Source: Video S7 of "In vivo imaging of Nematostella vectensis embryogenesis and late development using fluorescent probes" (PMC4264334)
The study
The authors inject mRNA for fluorescent probes into eggs of the sea anemone Nematostella vectensis, a cnidarian, and image the living animals from early cleavage to the polyp stage, to test which cells and structures the probes can show.

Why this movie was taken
It is part of the survey of what the F-actin probe labels in polyps. A live juvenile polyp, injected with Lifeact-mTurquoise2 mRNA at the start of development, is filmed while it moves; polyps move by ciliary action and peristaltic body movements. Single panel, one channel: cyan is Lifeact-mTurquoise2, which binds filamentous actin; unbound probe can also give a diffuse signal. Laser scanning confocal. No drug or mutant is stated. Frame interval, total duration, scale and exact age of this animal are not given.

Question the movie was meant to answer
Where is the Lifeact signal in a living polyp, and does its distribution change as the animal moves?

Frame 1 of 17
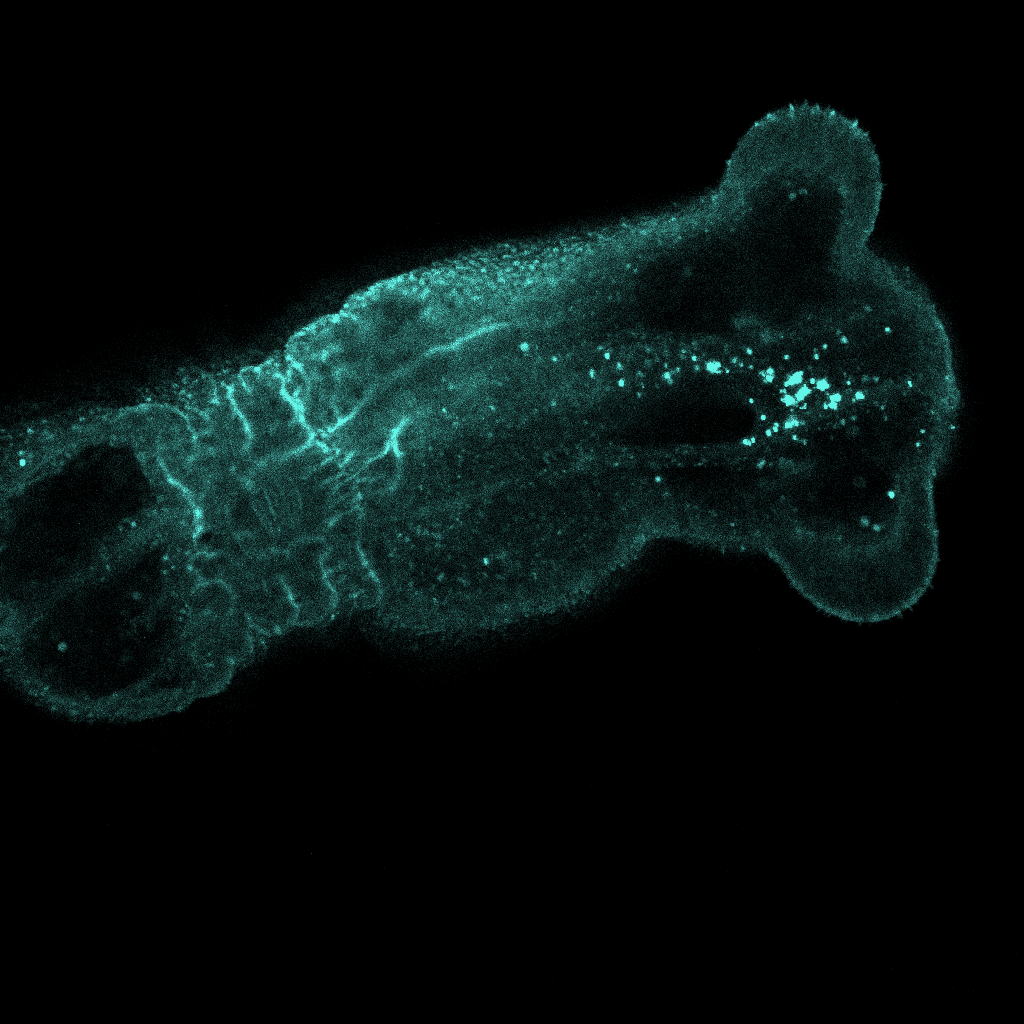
A juvenile Nematostella polyp is essentially a two-layered tube: an outer ectoderm and an inner gastrodermis, separated by mesoglea, around a fluid-filled gut that extends into the tentacles. In this species, gastrodermal epitheliomuscular cells carry actomyosin fibres at their bases. Ring-oriented fibres narrow the column, longitudinal fibres along the mesenteries shorten it, and the enclosed fluid passes the force on as a hydrostatic skeleton. Lifeact-mTurquoise2 should mark this muscle along with cortical and apical actin, so the movie tests whether its pattern changes as the body deforms.

Here the mid-column is already contracted. Its wall is thrown into transverse pleats with strong Lifeact lines along them, as expected if longitudinal muscle has shortened this stretch, although infolded cell surfaces stacking their actin could also brighten the creases. Lengthwise bands running toward the head are probably mesentery muscle, and the fine parallel striations between the pleats may be muscle fibres. The oral half is smoother and more relaxed, with two stubby, hollow tentacles whose surfaces bear actin-rich points, probably the apical hair-bundle cones of sensory cells or cnidocytes. Bright granules around the presumed pharynx could be probe aggregates or autofluorescent material, so I would not read them as F-actin.

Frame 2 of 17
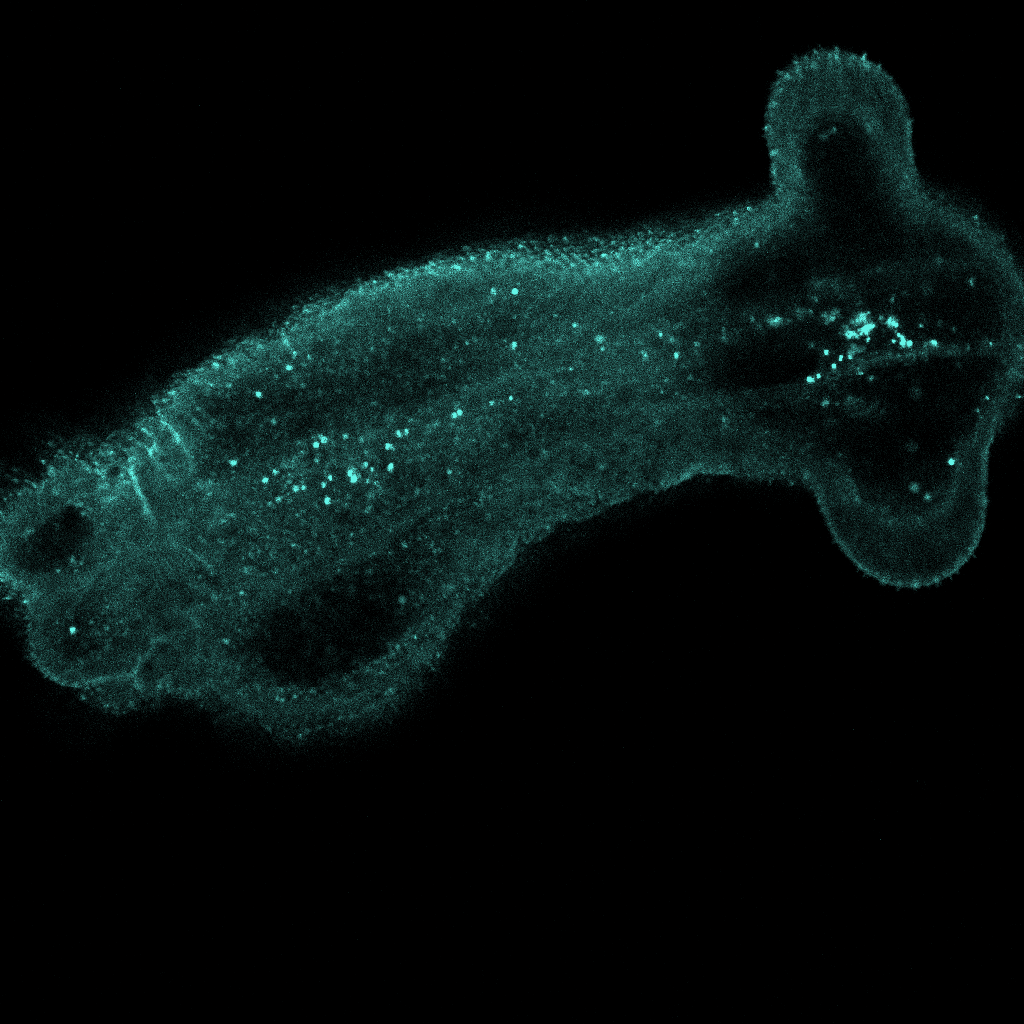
The mid-column has relaxed and lengthened, and the pleated zone now sits much nearer the aboral end. This fits a peristaltic contraction travelling away from the mouth, with circular muscle squeezing and longitudinal muscle shortening successive stretches. With only two frames, though, the same folds could instead have been left behind as the column between them and the head elongated. The aboral gut space has narrowed while a wider space has opened in the formerly pleated column, so gut fluid has probably been pushed orally, helping to advance the head and make one tentacle longer and more finger-like.

Most of the strong transverse Lifeact lines vanished as the wall smoothed, leaving a few in the remaining folds. They therefore mark a deformation state, through stacked cortical actin or bunched muscle fibres, and need not mean new actin assembly; a shifted optical section could also contribute. The pharyngeal granules moved with the head, whereas those now seen in mid-column may be gut contents or mesentery material brought into focus.

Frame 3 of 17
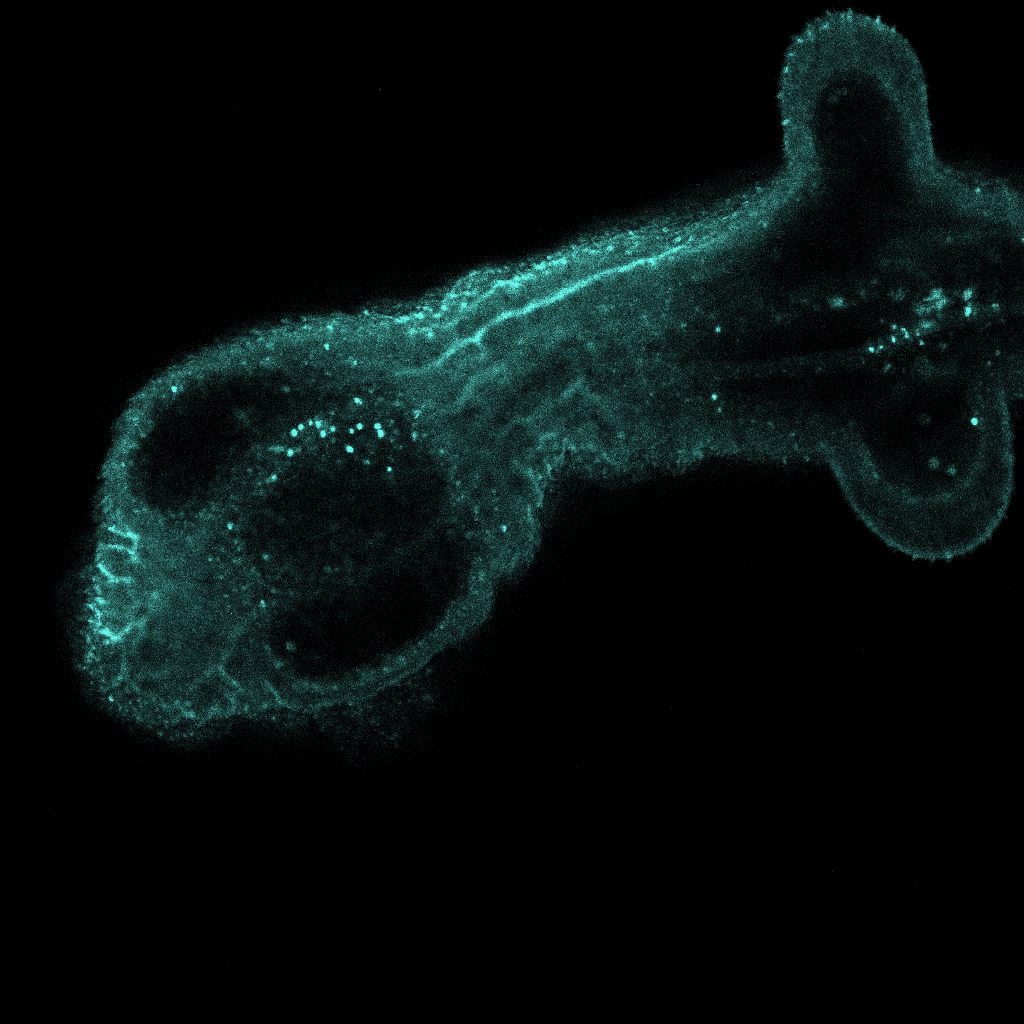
The polyp now squeezes the column behind the pharynx while its aboral half swells. The column narrows to a neck, and large gut spaces open in a rounded aboral end that has been drawn toward the head. This fits circular muscle closing the neck and driving gut fluid aborally, the reverse of the previous interval, while longitudinal muscle shortens the far end. The neck could be the start of a new peristaltic wave, but three frames cannot establish its direction.

The strongest Lifeact lines now run lengthwise along the neck, with short transverse ones at the aboral tip. Narrowing should buckle the wall lengthwise and shortening crosswise, so this switch supports lines that follow deformation. The long line could instead be longitudinal muscle or the tissue-layer boundary entering the optical section.

The mid-column granules now follow a partition between the gut spaces, making mesentery-associated material likelier than free gut contents. The tentacles keep their shape and actin-rich surface points.

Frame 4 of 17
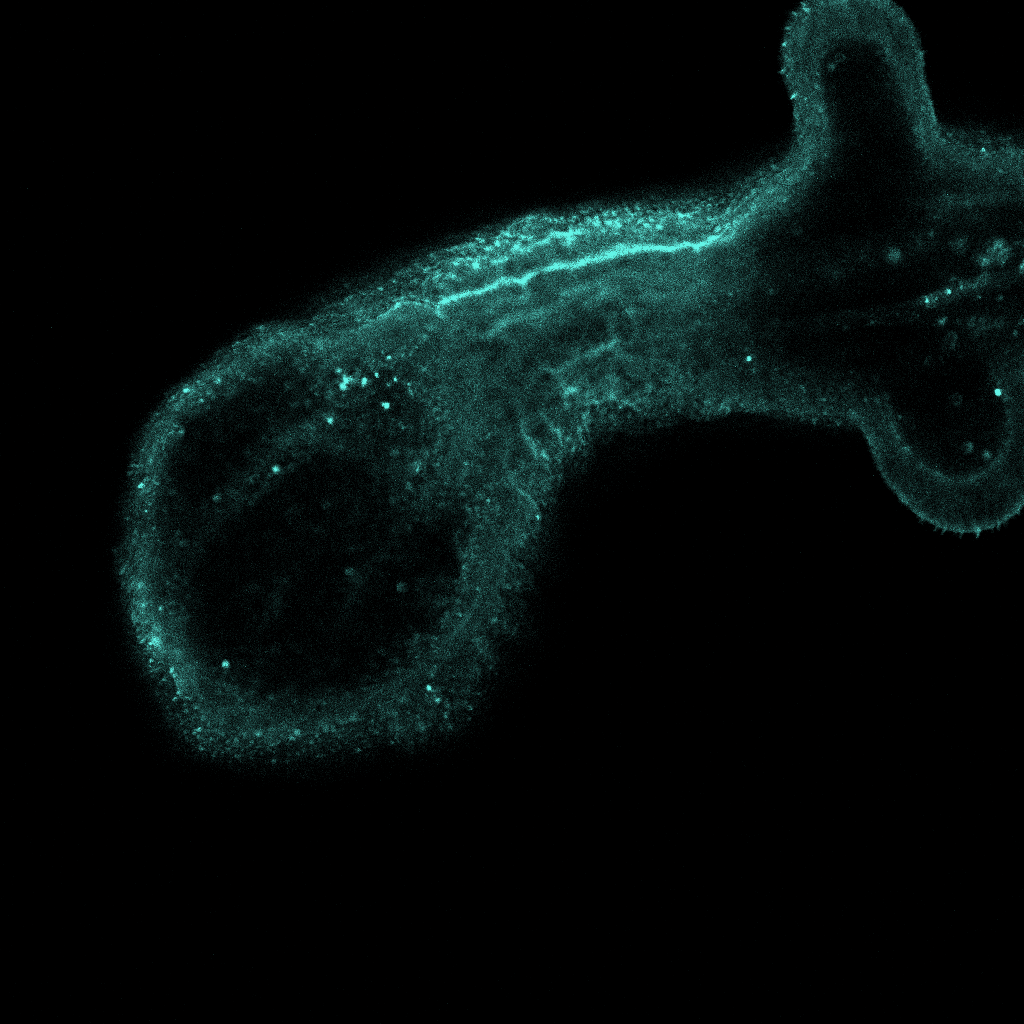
The polyp holds the constriction behind the pharynx while its aboral end inflates further. The neck stays about as narrow and shifts only as far as the tentacles do, so circular muscle there is probably under sustained contraction; this interval gives no sign of a travelling wave. The column is also bent at the neck, probably because longitudinal muscle has shortened one side more than the other. The gut space now reaches closer to the aboral pole inside a smooth, rounded wall, which fits fluid pressing on a relaxing aboral wall, although a change in optical section could also enlarge the cavity.

The transverse Lifeact lines at the aboral tip disappear as that wall smooths, further support for lines that depend on folding. The lengthwise line persists and strengthens orally along the outer side of the bend, whereas short lines on the inner side, where the wall is pinched together, run mostly crosswise. Opposite flanks of one contracted stretch thus carry differently oriented lines, as local compression would predict. The long line lies beneath the speckled ectoderm and is slightly wavy, suggesting a buckled layer boundary or basal gastrodermal muscle, though Lifeact alone cannot separate these. The partition is fainter and its granules cluster near the neck, so the mesentery has probably shifted or partly left focus.

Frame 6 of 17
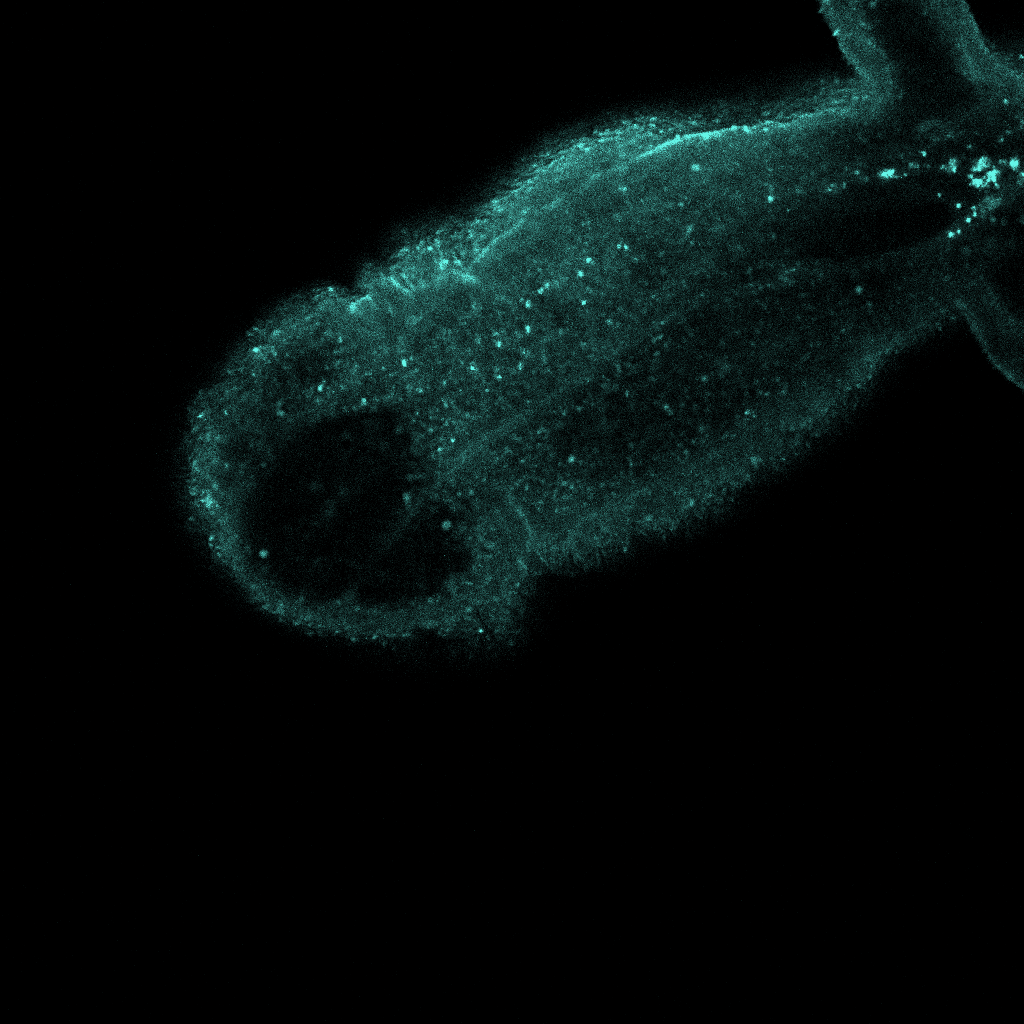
The constriction now appears to be travelling aborally, so the neck noted earlier was probably the start of a peristaltic wave. The wall behind the pharynx relaxes and the column there widens and lengthens, while the narrowest point moves to a pair of notches bordering a smaller aboral bulb. Circular muscle is probably releasing orally while fibres farther back contract. As the bulb's gut space shrinks, some fluid has probably returned orally through the incomplete constriction, helping to inflate the column and advance the head.

The long Lifeact line first kinks sharply at the constriction, then shrinks to a smooth stretch near the tentacles and faint remnants as the column fills out. Short transverse lines persist at the notches. The signal thus again follows local deformation. However, the section now passes through more tissue and scattered granules and less open lumen, so the line may partly have left focus; its fading does not show F-actin disassembly.

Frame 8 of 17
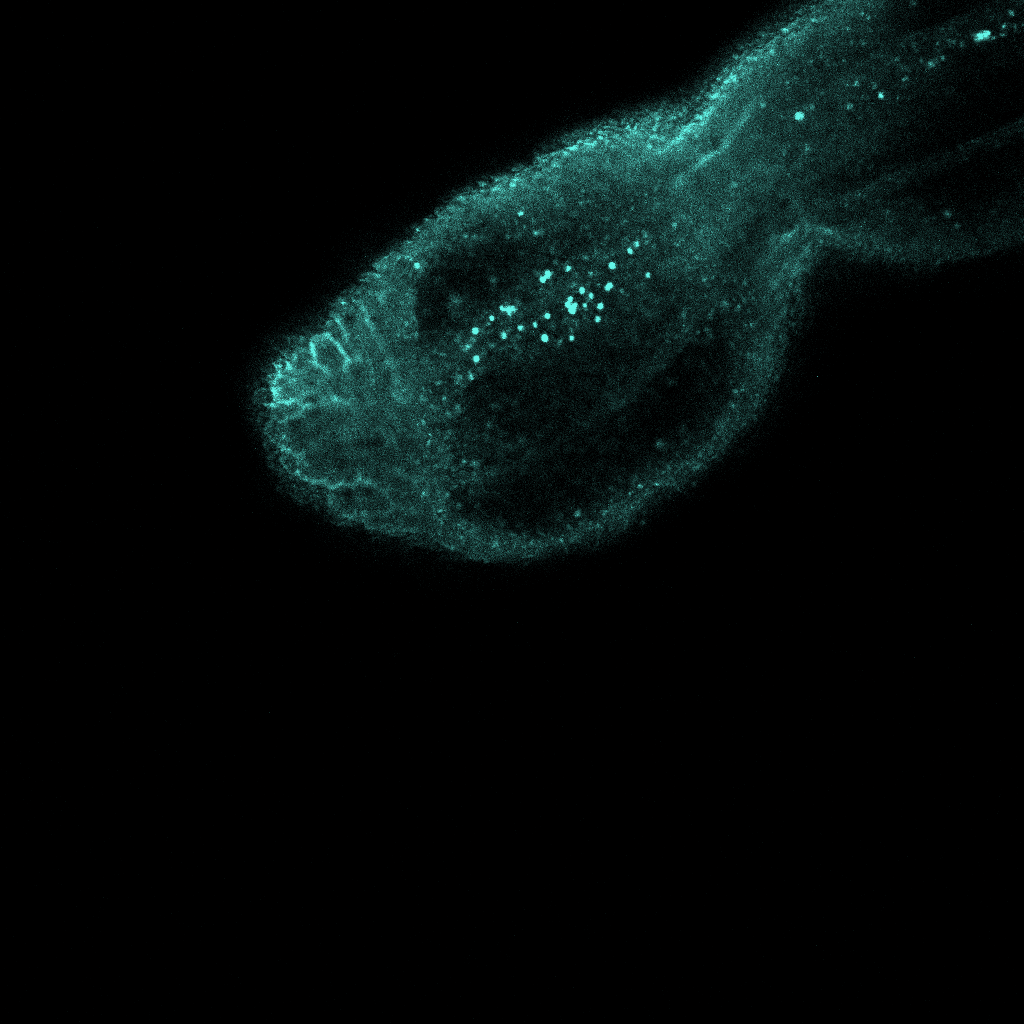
The peristaltic wave has run into the aboral end and emptied it, and a new constriction has formed behind the pharynx. The bulb's gut space first collapsed, leaving a crumpled, lobed tip. The tip then became a compact cone with no obvious lumen, while large gut spaces opened just oral to it. Circular and longitudinal muscle probably squeezed the tip together, sending fluid orally. The new neck probably now traps much of that fluid and swells the column between the two contracted regions. This repeat of the earlier neck strengthens the case for successive oral-to-aboral waves. The head has meanwhile advanced until its tentacles leave the field, and the aboral tip has followed by about a quarter of a column width, so the whole polyp has shifted headward. That fits peristaltic crawling, but drift of the animal or stage would look the same.

Lifeact lines first outline the tip's lobes, then form loops and branching creases in several directions, as expected if the wall is compressed along both axes. Short lengthwise lines reappear at the new neck, so the pattern again follows deformation. The granules regroup between the gut spaces, supporting their association with a mesentery.

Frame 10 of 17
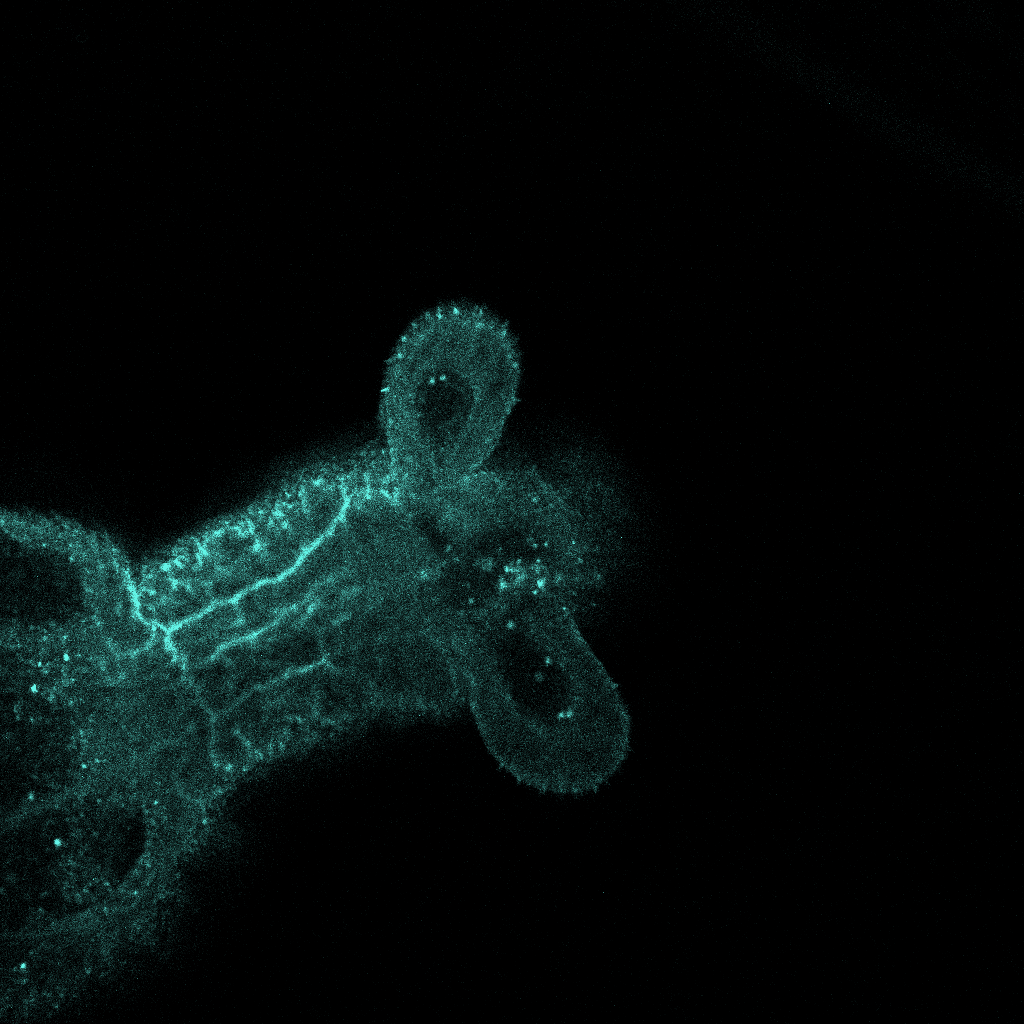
The polyp first refills its aboral end; in the next view, it is squeezing the column just behind its tentacles. As the compact tip reopens into a blunt, fluid-filled bulb, the neck becomes shallower. Aboral muscle has probably relaxed, letting gut fluid return, so the emptying seen earlier was brief. Most of the tip's Lifeact creases disappear as its wall stretches, again linking them to deformation.

The view then jumps to the oral half, with a different background and noisier signal, so the field was probably repositioned and the detector setting changed after an unknown pause. The constriction need not follow directly from the refilling, and the jump cannot measure retraction or crawling. Behind the head, a narrow stretch ends at a sharp groove where the column widens around gut spaces. Circular muscle probably constricts this stretch, perhaps as another wave begins. Strong lengthwise lines there meet a transverse line in the groove, fitting buckling along the narrowed wall and infolding at its edge. The evenly spaced lines could also include mesentery muscle. The tentacles are short and open-lumened, still with actin-rich surface points.

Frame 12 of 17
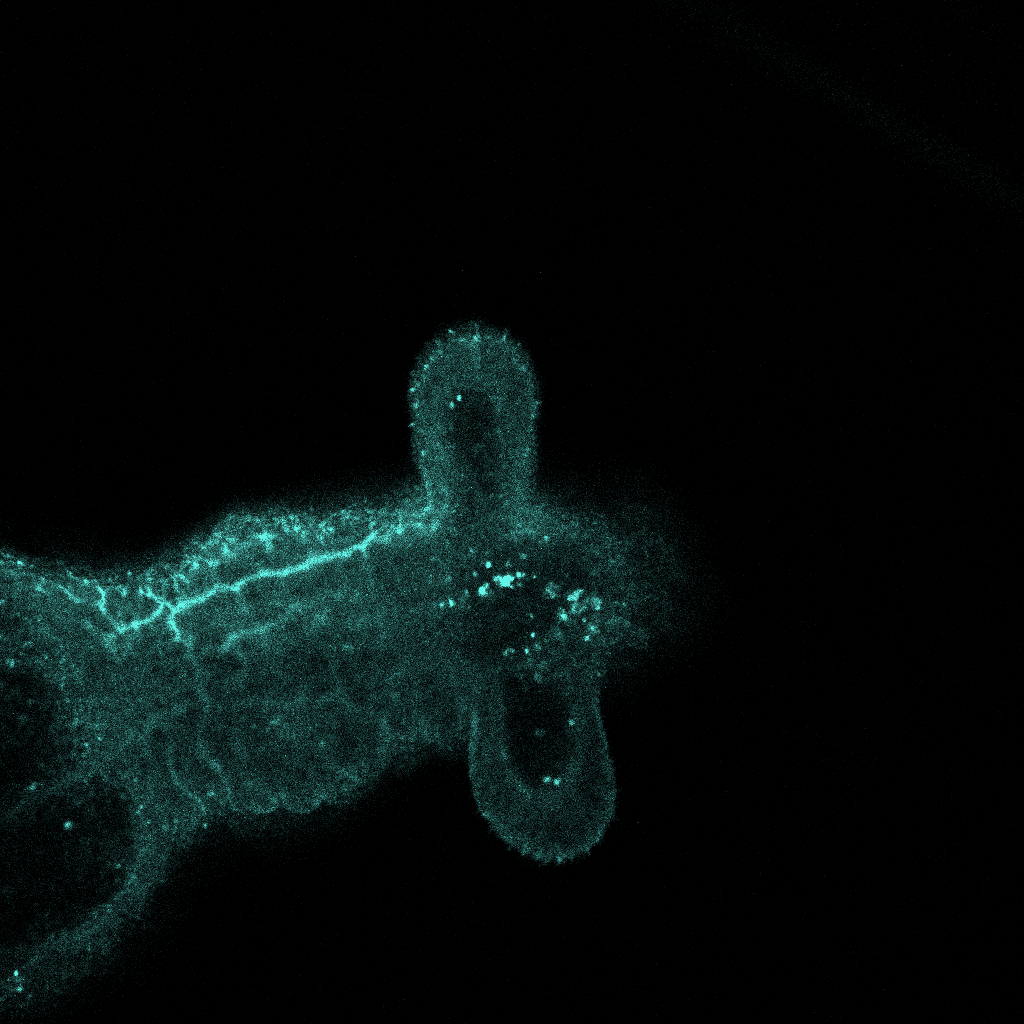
The constriction behind the tentacles first tightens slightly, then relaxes and passes aborally, which supports the earlier guess that it was the start of another peristaltic wave. At its narrowest the column loses about a tenth of its width before it widens again, and the narrowest point lies farther from the head at each step. On relaxing, the column bulges most on one side, while the sharp groove opens into a shallow saddle lying slightly aboral to the branched Lifeact junction that marked it. Circular muscle is probably releasing orally and tightening farther back, pushing some fluid into the head. This would explain why the tentacles become slightly longer and slimmer, one lumen extends to its base and a granule-lined space opens in the presumed pharynx, although the head also rotates and may have changed focus.

As the groove unfolds, its Lifeact lines spread apart. Lengthwise lines fade over the bulging side, but the strongest persists, straightening with little change in length. This line and its junction remain recognisable as the wall reshapes, so they could mark a lasting structure, such as basal muscle or a mesentery attachment. A crease that has not yet opened would look the same over so few frames.

